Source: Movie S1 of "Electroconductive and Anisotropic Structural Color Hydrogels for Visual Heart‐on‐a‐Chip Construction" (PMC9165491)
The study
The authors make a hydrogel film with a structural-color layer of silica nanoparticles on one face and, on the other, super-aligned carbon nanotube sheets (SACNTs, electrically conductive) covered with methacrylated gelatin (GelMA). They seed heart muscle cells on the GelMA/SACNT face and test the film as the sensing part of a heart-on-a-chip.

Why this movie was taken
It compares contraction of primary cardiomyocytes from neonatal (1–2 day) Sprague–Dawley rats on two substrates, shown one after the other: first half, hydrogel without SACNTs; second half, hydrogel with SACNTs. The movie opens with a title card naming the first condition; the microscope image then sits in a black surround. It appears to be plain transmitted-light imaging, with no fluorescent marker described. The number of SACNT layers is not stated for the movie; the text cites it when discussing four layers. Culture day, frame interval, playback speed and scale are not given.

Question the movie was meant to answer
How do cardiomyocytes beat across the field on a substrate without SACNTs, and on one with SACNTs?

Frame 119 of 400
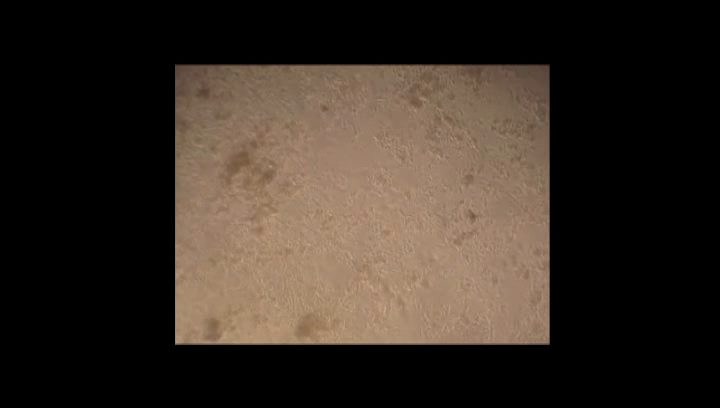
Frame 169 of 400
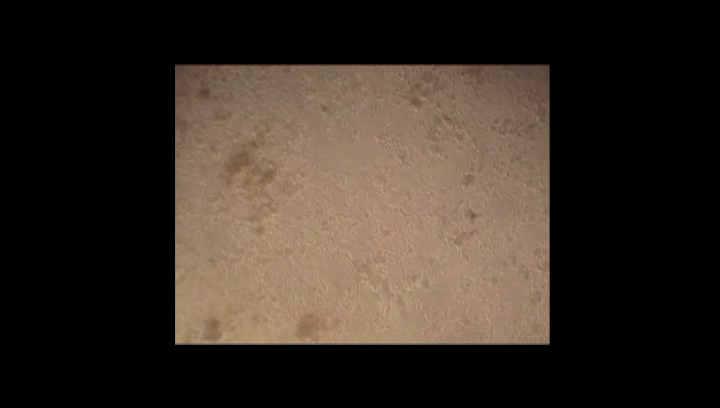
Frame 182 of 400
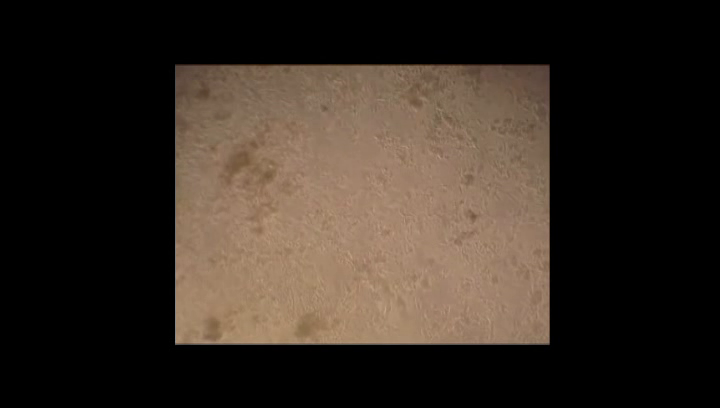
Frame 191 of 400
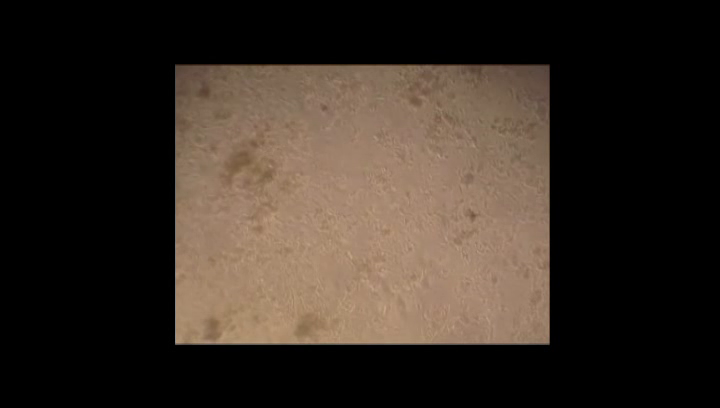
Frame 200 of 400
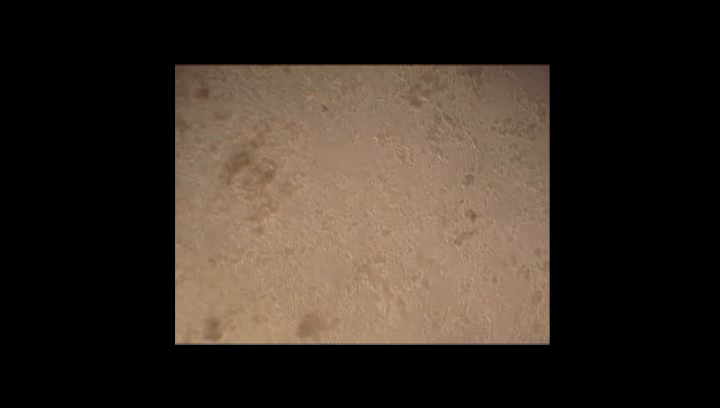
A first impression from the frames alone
The clump's lag shrinks beat by beat to almost zero, then returns. The cells around the clump converge about 5, 3, 2 and then 1 or fewer frames after the layer (layer beats near 94, 109, 124 and 139). In the last two beats they trail by about 4 frames (173/177 and 190/194). A steadily shrinking lag that then returns is more specific than random jitter. It resembles two weakly coupled oscillators slipping in phase, or a conduction path that shortens its delay and then fails or resets. Passive dragging through the gel should give a nearly fixed delay. The oscillator reading is inference, because only motion is visible and the lag around the 157 beat is not clearly documented.

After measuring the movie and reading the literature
A heart-cell clump drifts against its neighbours' beat
In one recording on plain gel, a clump of rat heart cells beats as often as the upper and right part of the surrounding layer, but its delay shrinks over four beats from about a third of a cycle to nothing, both then pause, and the delay returns; the cause is untested.

What cannot be tested comes first. This is one clump in one movie, with seven timed beat pairs and no voltage, calcium or coupling block. The timing is measured; its cause is not.

The timing holds. The clump pulls its neighbours inward in a sharp pulse, while the layer shifts as a sheet, most strongly in the upper right. At half-rise the clump trails that layer by 4.7, 3.4, 1.2, 0.1, 2.0, 4.0 and 3.6 frames. Peak and relaxation times show the same closing and reopening. Analysis settings and random half-tiles move each value by at most 0.15 frame, and artificial clump beats planted at a fixed delay come back within 0.4 frame. Dragging and signal leakage therefore do not explain the swing.

It does not hold for the whole layer. Of 17 usable tiles away from the clump, 11 show the full pattern, all in the upper, middle and right field; the 6 failures are the lower tiles and one at mid-height. Two lower-left tiles move nearly with the clump. The claim is limited to the upper and right layer.

While the delay closes, the clump's intervals are 13-14 frames and the layer's 15. After they coincide, both take their longest interval, 21.3 and 19.5 frames, and the delay reopens. Eight beats match eight, so this is not a phase slip. A bottom patch contracts on every second clump beat, four of eight, though it was picked from about twelve sites and its uncorrected chance is 3%.

I favour weakly coupled cell groups with some pacing by the clump, at about even odds. A shifting wave source, perhaps outside the frame, is nearly as good: it explains the shared pause and the nearly synchronous lower tiles. Shuffled independent intervals share their longest cycle in 17% of draws and keep the lag as narrow in 10%, so coupling is not proven. Nor does the lag predict the next interval.

The paper counts rhythms (Figure 4d) and says plain-gel cells beat at several rhythms; I found no delays reported. The supplement adds alignment, not beating. The nearest known result is intermittent entrainment with drifting delay and 2:1 to 4:1 ratios in grafted heart tissue (PMC12477673). Shifting initiation sites on soft substrates are also known (PMC4452796). What is left is one well-timed instance. Calcium or voltage imaging across the clump's edge, over many more beats, would decide between the two readings.

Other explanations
1. Shifting wave origin or path, possibly from outside the field (about 0.35). For: shared pause, the right-edge delay changing from 2.7 to 9.4 frames, lower tiles moving nearly with the clump, the every-second-beat patch. Against only its simplest form: a fixed path that slows with rate, since layer intervals stay 14.8-15.0 while lag falls. Not excluded.

2. Independent rhythms that look locked (about 0.1). For: the 17% and 10% shuffles. Against: 8:8 count and shared long cycle.

3. Passive dragging (<0.05). Against: sharp radial convergence, a clump trace that stays flat while the layer is contracted near frames 92-95 and 171-173, and fixed injected lags staying fixed.

4. Tracking, compression or playback artefact (<0.03). Against; no frozen frames mark the pause; a right-edge contraction falls inside it. Uneven playback could alter intervals but not turn a lag of 4.7 into 0.

Electrical and mechanical coupling cannot be told apart.

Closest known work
Nearest: PMC12477673 (opened), engineered tissue grafted on rabbit heart. Same: drifting delay interrupted by entrainment, ratios of 2:1 to 4:1, one Wenckebach-like run. Differs: graft on a whole heart, calcium and ECG; no 1:1 in the passages read. Left as new: only this instance, a 1:1 pair in one unstimulated culture whose delay closes and reopens around a shared pause.

PMC3123623 (opened): two cardiomyocytes or small networks joined by fibroblasts lose and regain synchrony. Differs: designed chip; no beat-by-beat closing delay in the passages read.

PMC4452796 (opened): neonatal rat monolayers on soft PDMS have more, shifting initiation sites than on glass. It supports rival 1.

PMC9541716 (opened): origin of beating switches in murine cultures; also cites synchrony without contact.

PMC12900431 (opened): phase resetting and N:M locking of stimulated spheroids.

PMC8178324, PMC5797104, PMC8313529: search abstracts only.

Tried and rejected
- Leakage of layer motion into the clump signal: rejected by injection.
- Choice of reference, window or filter: no effect.
- Dependence on the onset landmark: peaks and relaxation show the same shape.
- A pattern shared by the whole layer: rejected, 11 of 17 usable tiles.
- Rate-dependent slowing on one fixed path: does not fit.
- Phase slip: rejected, 8 clump and 8 layer beats.
- Rotating wave: considered from onset order, not shown.
- A check gave no output and was rerun as a check.

